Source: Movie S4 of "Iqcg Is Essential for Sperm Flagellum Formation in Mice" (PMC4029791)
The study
The authors made mice in which the gene Iqcg, encoding an IQ motif protein, is knocked out by a targeting cassette that truncates its transcript. They examine sperm development and other tissues, including those that carry motile cilia (trachea and oviduct).

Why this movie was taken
It is the knockout trachea recording in a set that also has wild-type trachea, and wild-type and knockout oviduct. Trachea was isolated in DMEM preheated to 37°C, cut into small pieces and filmed live on an inverted phase contrast microscope with a colour digital camera. There is one panel and no fluorescent marker; colours in the image do not report any molecule. The paper does not identify the individual structures in the frame or the loose objects in the medium. No clock or scale bar is printed, and frame interval, playback speed and magnification are not stated. The file has 1153 frames, of which about 374 are distinct, so many are repeats.

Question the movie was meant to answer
Do the cilia on this knockout tracheal tissue move, and if so, how?

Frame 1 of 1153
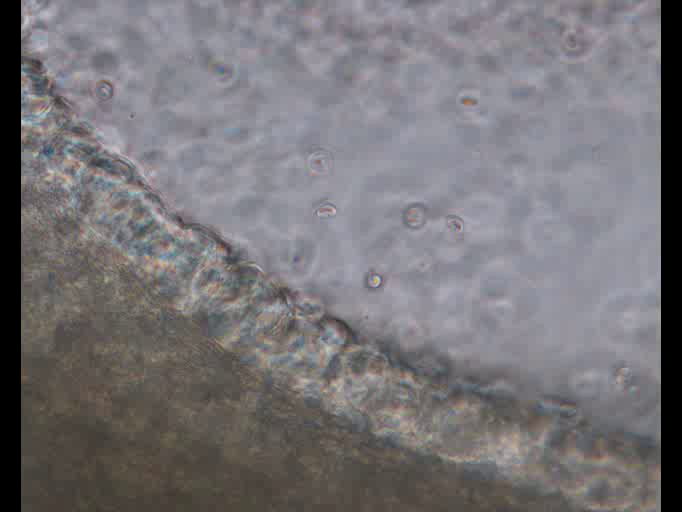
The tracheal lining is a sheet of epithelial cells in which multiciliated cells carry hundreds of motile cilia each, beating to sweep fluid and mucus along the airway. In each cilium, dynein motors burn ATP to slide the microtubule doublets of a 9+2 axoneme, and linkers and regulatory complexes turn that sliding into bending. IQCG has an IQ motif, a typical calmodulin-binding sequence, and work on other cilia and flagella places it in the nexin-dynein regulatory complex, which coordinates the dyneins. The knockout therefore asks whether airway cilia can still beat, and drive flow, without normal IQCG.

In this cut piece, the translucent band along the free edge is probably the epithelium, and the dense tissue behind it is probably the connective tissue and cartilage of the wall, too thick to pass much light. The band is continuous and its surface uneven, so the lining seems to have survived dissection here. A blurred dark fringe along part of the edge could be cilia, but single cilia are not resolved. The loose round and narrow bodies in the medium, probably red blood cells seen face-on and edge-on, could act as natural flow tracers. One still frame cannot show whether the cilia beat; displacement of these cells near the surface, and flicker at the edge, will be the test.

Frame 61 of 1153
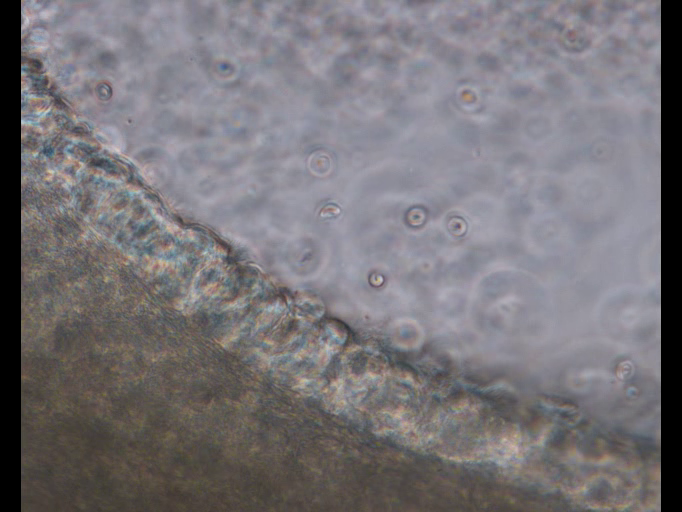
The knockout airway cilia are beating: along the free edge on one side of a domed cell, short hair-like tufts flicker within every two frames while the tissue behind them holds still. The flicker comes in patches with quieter edge between them, which fits multiciliated cells interspersed with other cells. Each stroke is too fast to follow at this sampling, so its shape and rate stay open.

This beating does not sweep the nearby loose cells along: nearly all of them shift by less than their own diameter. One cell just off the lining, on the other side of the domed cell, sharpens into a clear ring with little sideways movement. It shivers far more from moment to moment than cells farther out, so cilia beneath it are probably pushing it.

Other cells turn almost in place. One changes from a narrow profile to a round one, as a disc would when it tips, which supports the red blood cell reading; gentle shear, settling or residual currents could all do this. With no known frame interval, neither flow speed nor beat frequency can be given, so a subtle effect of losing normal IQCG remains possible.

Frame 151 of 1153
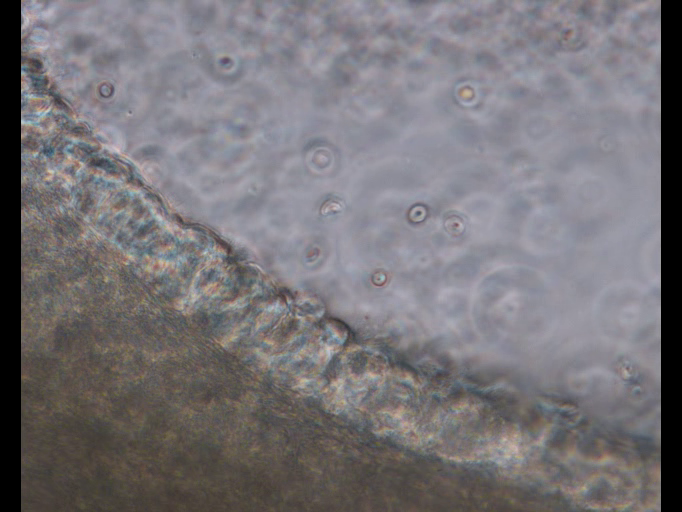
The cilia keep flickering along the knockout lining, yet they still drive no obvious stream along its edge. The ring-shaped cell beside the dark fringe, on the other side of the domed cell from the strongest tufts, fades early in this interval and leaves a faint halo in the same place. It has not left: a weak ring stays and gains contrast again toward the end, so it is probably turning or shifting in depth where it sits.

Farther out, most loose cells creep together by less than a diameter, mostly outward from the tissue, which suggests a weak bulk current. Of two neighbouring cells, one tilts and sharpens while the other blurs. The lining keeps its focus, so cells moving or turning at different depths explain this better than a focus shift.

Fine, hair-like streaks also show in the fringe near the domed cell, but they change less than the tufts farther along the edge. Cilia there may beat less, or lie out of focus. No full stroke can be followed anywhere, so waveform and true frequency remain unknown.

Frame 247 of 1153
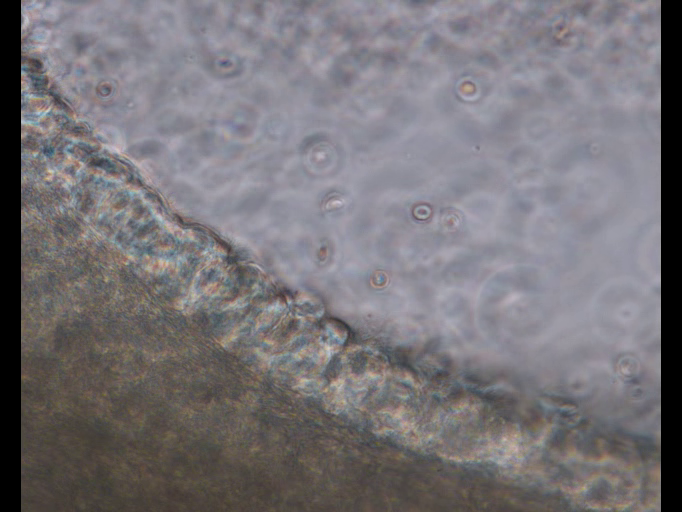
The beating cilia are probably turning a cell held at the surface: the ring-shaped cell beside the fringe comes back to a clear, dark-centred view mid-interval, then loses its dark centre abruptly, all in nearly the same place. It also shivers within every two frames, much faster than this slow change. A cell rolled or rocked by cilia under it would show both; a small vertical eddy is possible. A whole-field focus shift is unlikely, since the lining stays equally sharp.

The tufts on the other side of the domed cell flicker as before, most clearly where their hairs stand out against the medium, so the beating is sustained.

Farther out there is still no stream along the edge. Two neighbouring cells move slightly closer together, the sharper one turning in place, while a cell nearer the lining shifts by roughly half its width. Such unequal motions suggest weak, uneven flow added to the slow drift.

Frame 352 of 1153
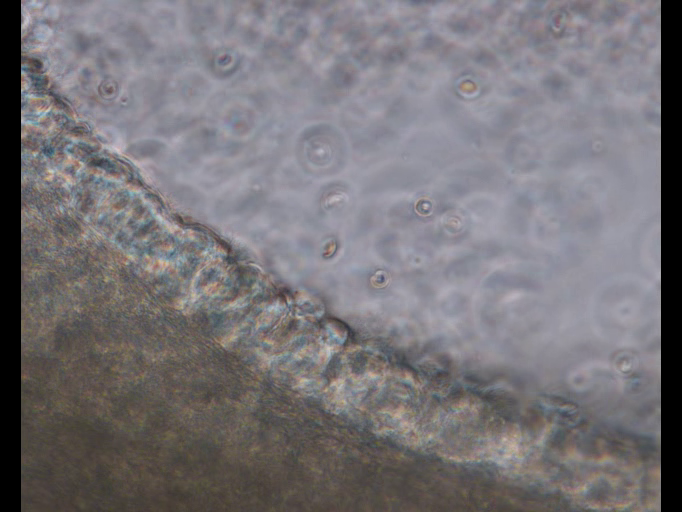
The knockout cilia go on beating in the same patches of the edge, with no sign of slowing, but they still do not drive a coherent stream. The ring-shaped cell beside the fringe remains in place as a faint ring with a pale centre for most of the interval, then dims further. It probably never left, and now shows a different face or depth from the dark-centred view; its fast shivering continues, which fits contact with moving cilia.

Farther out, most loose cells creep slightly away from the tissue, by less than a diameter. One of the neighbouring pair drifts outward and changes from an oval ring to a compact round profile, while its partner hardly moves. The narrow cell tilts and sharpens, and the one nearest the domed cell gains a notched, cup-like outline, probably a red blood cell turning. Such unequal motions fit weak, uneven flow, but residual currents would do the same. The flicker shows that cilia move, while the direction and shape of their strokes stay unresolved.

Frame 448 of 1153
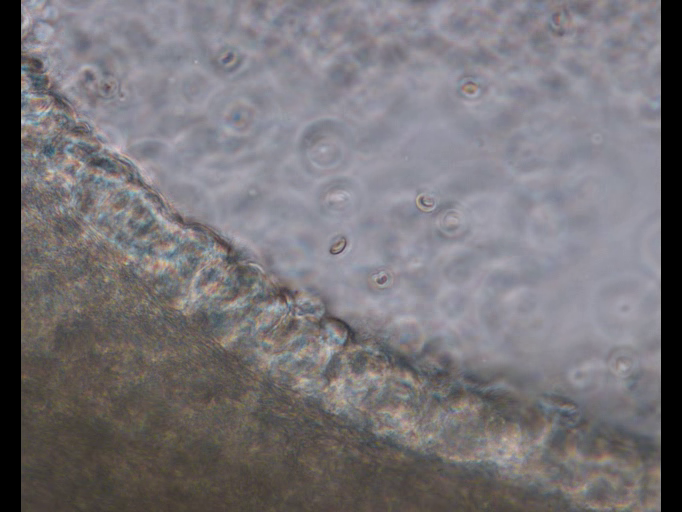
The beating cilia are doing mechanical work on a cell at the lining: the ring-shaped cell beside the fringe sharpens to a dark-centred view mid-interval, loses it quickly, then begins to return, all in almost the same place, while shivering from moment to moment. The slow build-up and quick loss repeat the previous two showings. Settling or a one-way current would not keep bringing the same view back, so the cell is probably held there and rolled or rocked by cilia.

The tufts along the rest of the edge flicker as strongly as before. Even so, fluid farther out moves only slowly and unevenly. The narrow cell creeps outward by less than its length and sharpens, while one of the neighbouring pair shifts slightly outward and tilts into an open, cup-like profile; its partner and the cell nearest the domed cell hardly move. Farther along the lining, another cell comes into view beside one already there, again without a stream along the edge. Local work without visible bulk transport could mean poorly coordinated beating, but a cut piece with normal beating might also give this.

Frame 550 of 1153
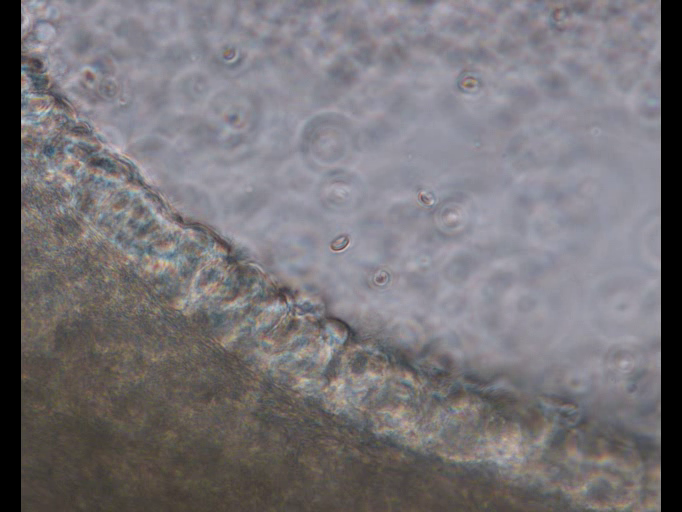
The knockout cilia keep beating and keep turning their trapped neighbour. The ring-shaped cell beside the fringe becomes clear, fades almost away, returns with its dark centre, then fades again as that dark spot slides toward the lining side of the ring. A mark that travels across a cell held in one place is what rolling would produce, and it fits rolling better than simple bobbing through focus. This slow cycle is not the ciliary beat, which shows as the much faster flicker of the tufts and shivering of the ring.

Farther out, red blood cells mostly turn in place while creeping slightly away from the tissue. The narrow cell tips open into an oval ring, the cup-shaped one of the pair narrows, and the notched cell near the domed cell becomes rounder. Farther along the lining, one loose cell fades out of focus while the body beside it darkens. Ciliary motion without normal IQCG is therefore clear; the stroke itself, and any subtle change in it, is not resolved.

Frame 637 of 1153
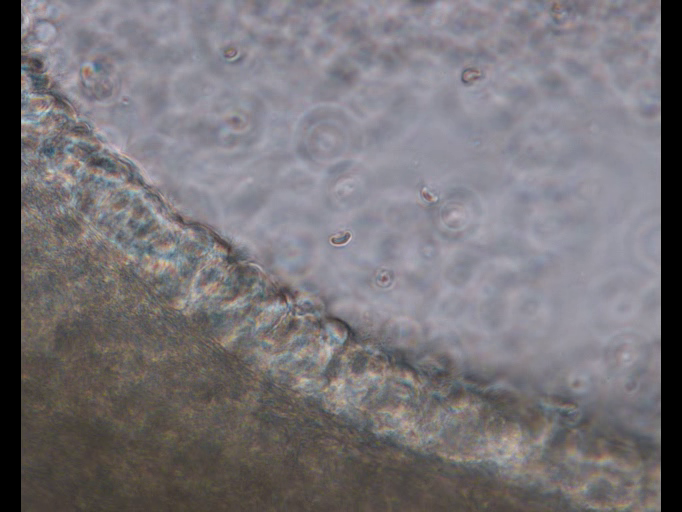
The cilia at the knockout surface continue to beat and to rock the ring-shaped cell. It sharpens early, stays visible for about half the interval and fades by the end, without being carried along the edge. This time its dark spot sits toward the lining side instead of at the centre, so the cell is probably showing another face as it rolls, not repeating the same view. The tufts beyond the domed cell flicker as before, which makes a lasting change in ciliary activity unlikely.

Away from the surface, red blood cells mainly turn. The oval one tips gradually into a bean shape, as a dished disc would when seen obliquely, and a more distant cell changes from round to folded. Both move outward by less than a diameter, while the notched cell near the domed cell slips only slightly. Weak shear or residual currents could do this. The motion reaching these cells is slow beside the flicker at the edge, so the cilia's effect is either confined near the surface or not organised into flow in this plane.

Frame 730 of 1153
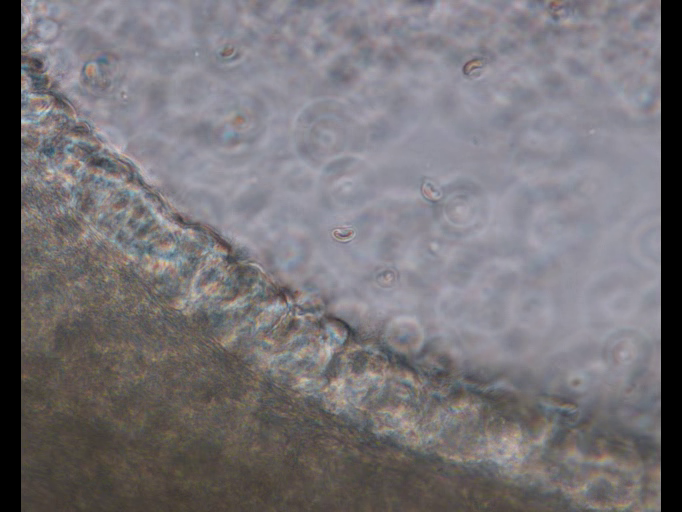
The ring-shaped cell is being turned at a fairly regular pace by the ciliated surface. It sharpens gradually to a clear ring with a dark centre around mid-interval, then within a few frames loses that view as the dark spot drops toward the lining side, and returns clearly by the end, all without noticeable sideways travel. The last three dark-centred views came about 140 and 150 frames apart, which fits a held cell rolling slowly under many fast strokes better than an eddy that would also carry it sideways.

Red blood cells farther out change slowly and one way: the bean-shaped cell levels and then shows a paler centre, its narrow neighbour opens into an oval, and most creep outward by less than a diameter. They neither shiver nor cycle with the ring, so a shared current or vibration explains its motion poorly. The disturbance is local, and the tufts along the edge still flicker within every two frames. Beating therefore continues without normal IQCG, though no cells stream along the lining and the stroke shape stays unresolved.

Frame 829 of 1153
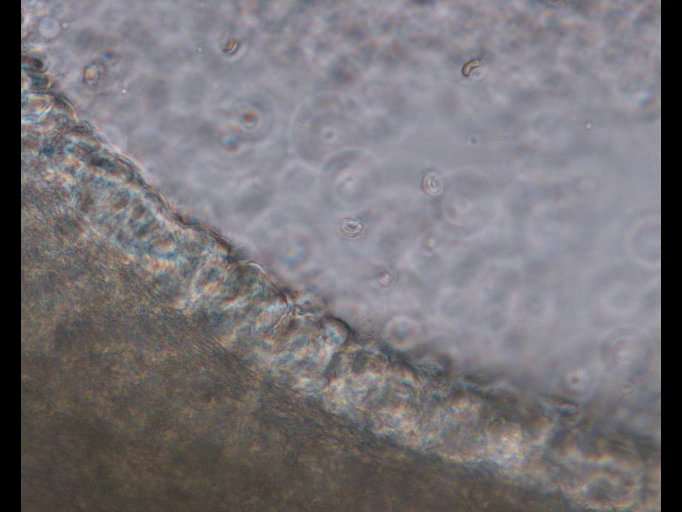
The cilia at the knockout surface keep beating at the same level, and the ring-shaped cell goes on turning with them. It stays in view beside the fringe, bright at first with its dark spot toward the lining side, dim after mid-interval, then dark-centred and clear again toward the end, with almost no sideways travel. The centred view returns about 150 frames after the last one, so the dim spell is part of the cell's usual turn and not a slackening of the cilia. The tufts beyond the domed cell flicker undiminished.

Farther out, a weak gradient of flow or differing depths probably separates two overlapping cells: one drifts away from the lining while its partner lags. The bean-shaped red blood cell drifts outward and shows a paler, doubled outline, and its neighbour turns gradually from narrow to oval. None is swept along the epithelium. The cilia are therefore producing no detectable directed transport among these cells, although they plainly move without normal IQCG.

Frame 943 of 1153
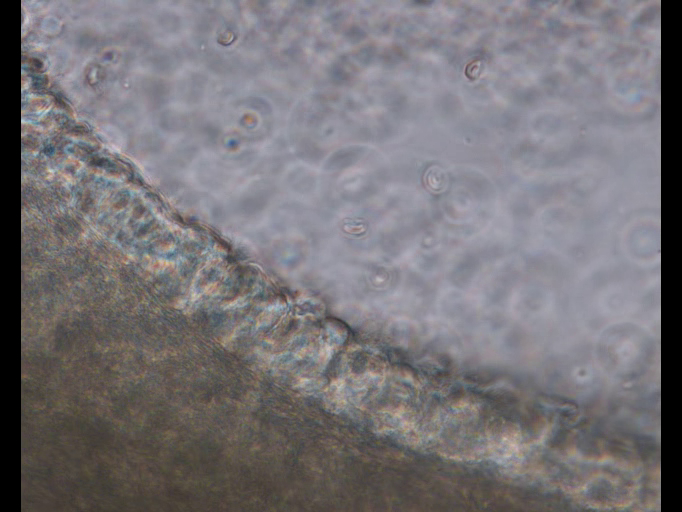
The ciliated surface continues to turn the ring-shaped cell at its usual pace. The cell stays dark-centred at first, then fades quickly as the dark spot moves to the lining side, remains a halo through mid-interval, becomes a distinct pale ring, then dims again, all within a fraction of its width. The same order of views has now been seen several times, which supports slow rolling of a held cell. Its fast shivering and the flicker of the tufts farther along the edge show that the cilia have not paused.

The red blood cells farther out change more steadily. The bean-shaped cell flattens toward edge-on, its neighbour becomes rounder as it creeps outward, and the cell nearest the domed cell slips slightly along the lining and gains a wider halo as it leaves focus. Slow turning without shared transport suggests weak shear, from cilia or residual currents. Beating without normal IQCG is sustained, but its waveform is still unresolved.

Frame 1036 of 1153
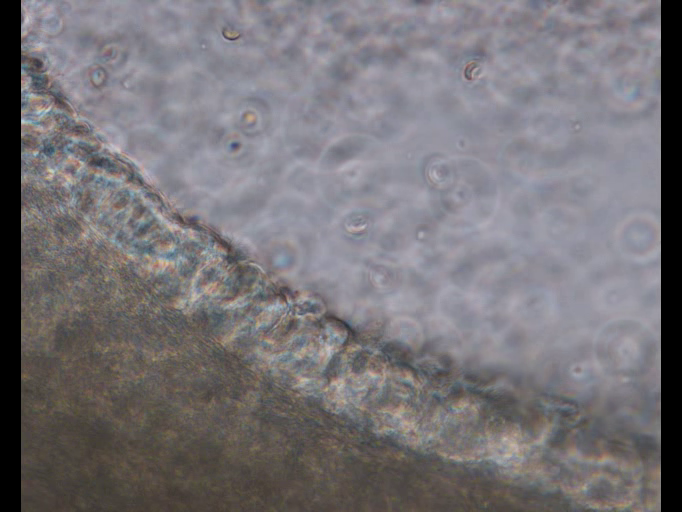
The beating cilia bring the ring-shaped cell round again: it sharpens from a faint halo to a clear ring with a dark centre by mid-interval, loses that view quickly, then remains a pale halo, without being carried along the lining. This is about 150 frames after its previous dark-centred view, with the same slow rise and fast loss. The regularity suggests steady driving by the cilia beneath, but it is the pace of the cell's turning, not the beat frequency.

Farther out, red blood cells keep turning slowly. The edge-on one opens into a cup and creeps outward with its rounder neighbour, while the cell nearest the domed cell stays in place and dims as it leaves focus. Another blurred cell, beside the flickering tuft on the other side of the domed cell, slips toward the epithelium. These unequal motions still fit weak shear or residual currents, or slow recirculation by the cilia, more than a stream along the lining. The frames show active cilia but cannot establish that their stroke is normal without IQCG.

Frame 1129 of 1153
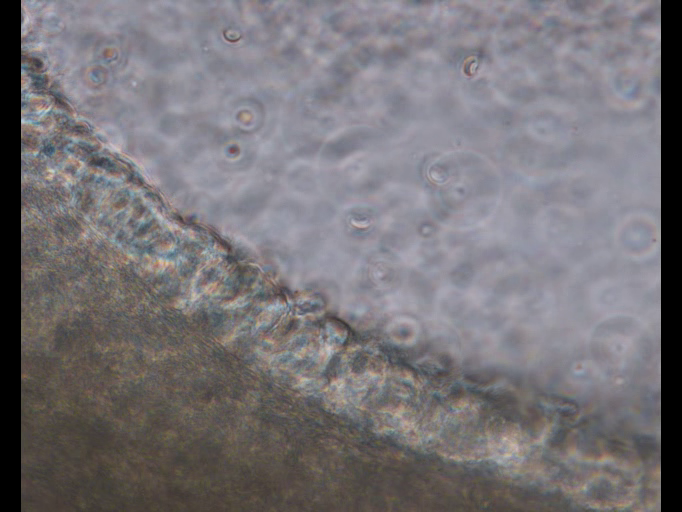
The ciliated surface turns its captive once more: the ring-shaped cell beside the fringe stays a faint halo through mid-interval, then returns as a clear ring with a dark centre, little displaced. As it returns it switches between clear and faint within two frames, so something under it is moving at the pace of the ciliary flicker, not at the slow pace of its turning.

Fluid close to the lining is not moving only outward, as the general creep had suggested. The blurred cell on the other side of the domed cell moves steadily up to the flickering tuft and loses contrast against the edge, as it would when crossing focus, and one small dark body farther along also shifts slightly toward the tissue, while the cup-shaped red blood cell creeps outward. Opposing drifts like these could be a slow recirculation, which the cilia might drive, but settling and residual currents remain possible. The knockout tissue therefore shows beating cilia and local agitation without clear directed transport.

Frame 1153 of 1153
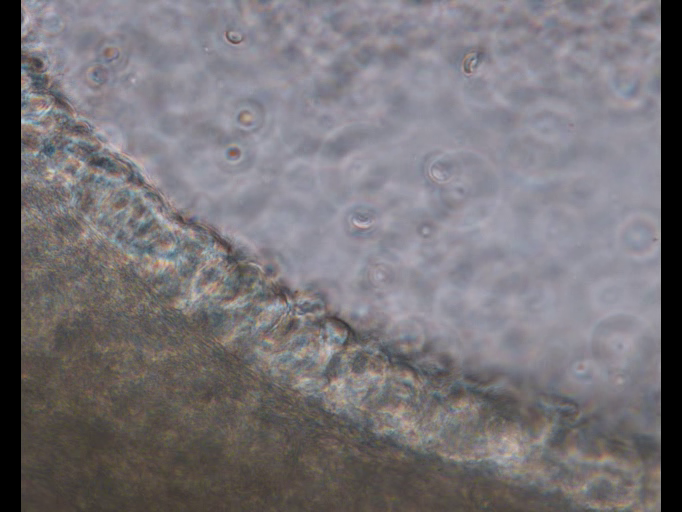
The knockout cilia are still beating as the recording ends. The ring-shaped cell beside the fringe flips between clear and faint within two frames, then its dark spot slides toward the lining side and the ring pales, as it has at this stage of earlier turns. These rapid flips are the movement of a cell shaken by strokes beneath it.

On the other side of the domed cell, the blurred body that had reached the flickering tuft darkens and sharpens against the edge and stays there. It is probably the same body coming into focus, so its approach has ended in contact or near contact with the cilia.

Red blood cells farther out barely move, so the fast disturbance stays close to the epithelium. Cilia without normal IQCG thus remain motile throughout. No sustained stream develops and no whole stroke can be traced, so true frequency, waveform and coordination need faster imaging, and comparison with the wild-type recording is needed to judge them.

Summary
In tracheal lining, dynein-driven cilia normally sweep fluid along the airway. IQCG (also called DRC9) belongs to the complex that coordinates those dyneins, so the test is whether knockout cilia still beat. Here the epithelium stays intact and in focus throughout (frames 1–1153), and hair-like tufts along its free edge flicker within every two frames from start to end. The flicker is patchy, strongest on one side of a domed cell, and several times larger than any change in the tissue behind.

On the other side of the domed cell, a ring-shaped loose cell is held beside the fringe. It shivers as fast as the tufts flicker, and more slowly shows the same sequence of views, with dark-centred views near frames 67, 191, 391, 527, 679, 827, 979 and 1117. The cilia are probably rolling it in place, about once every 150 frames.

Farther out, probable red blood cells turn and creep slowly. Most end farther from the tissue; one that starts near the lining moves about three cell diameters outward, while one near the domed cell moves less than half a diameter. From about frame 829 a blurred body moves the other way, up to a flickering tuft. No stream develops along the lining.

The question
Do the cilia move? Yes. Edge flicker is present in every interval, and the ring-shaped cell is shaken at the same fast pace while cells farther out are not.

How they move is answered only in part. The strongest patches have an apparent rhythm of about one cycle in four to five frames. The wild-type tracheal recording, sampled in the same way, flickers in patches with much the same apparent rhythm, and loose material there is not swept along the edge either. This argues against a gross loss of beating in the knockout, and makes the missing stream a poor sign of a defect. Sampling every second frame can disguise a faster beat, and the frame interval is unknown, so frequency in hertz, waveform and coordination are undetermined. Wild-type patches look larger and stronger, but contrast and focus differ between the two pieces.

Other work makes this plausible: Iqcg is required for mouse sperm formation [PMC3931569], and mice lacking another part of the same complex, DRC7, fail to build sperm flagella yet form normal-looking tracheal cilia [PMC6994161].

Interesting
1. The ring-shaped cell seems to roll in place, with a dark spot that crosses it slowly and is then lost. Steady strokes under a cell stuck to mucus or ciliary tips could do this. High confidence in the repeat, moderate in rolling. High-speed imaging with marked beads, before and after removing the cilia's energy supply, would test it.

2. Loose cells drift unequally away from the lining, several develop steadily wider halos, and at least one body near a tuft moves inward. A slow ciliary recirculation could do this, as could settling or warm-medium convection. High confidence in the drift, low in its cause. Bead tracking at several depths, with live and fixed tissue at constant temperature, would separate these.

3. Beating is patchy, with quieter edge and bulging cells between active tufts. Ciliated cells may alternate with secretory cells, which bulge in mouse airways; dissection damage or focus could also explain it. High confidence in the patches, low in the cause. Acetylated tubulin and club-cell CC10 staining, with wild-type tissue, would identify the cells and show whether ciliation differs.

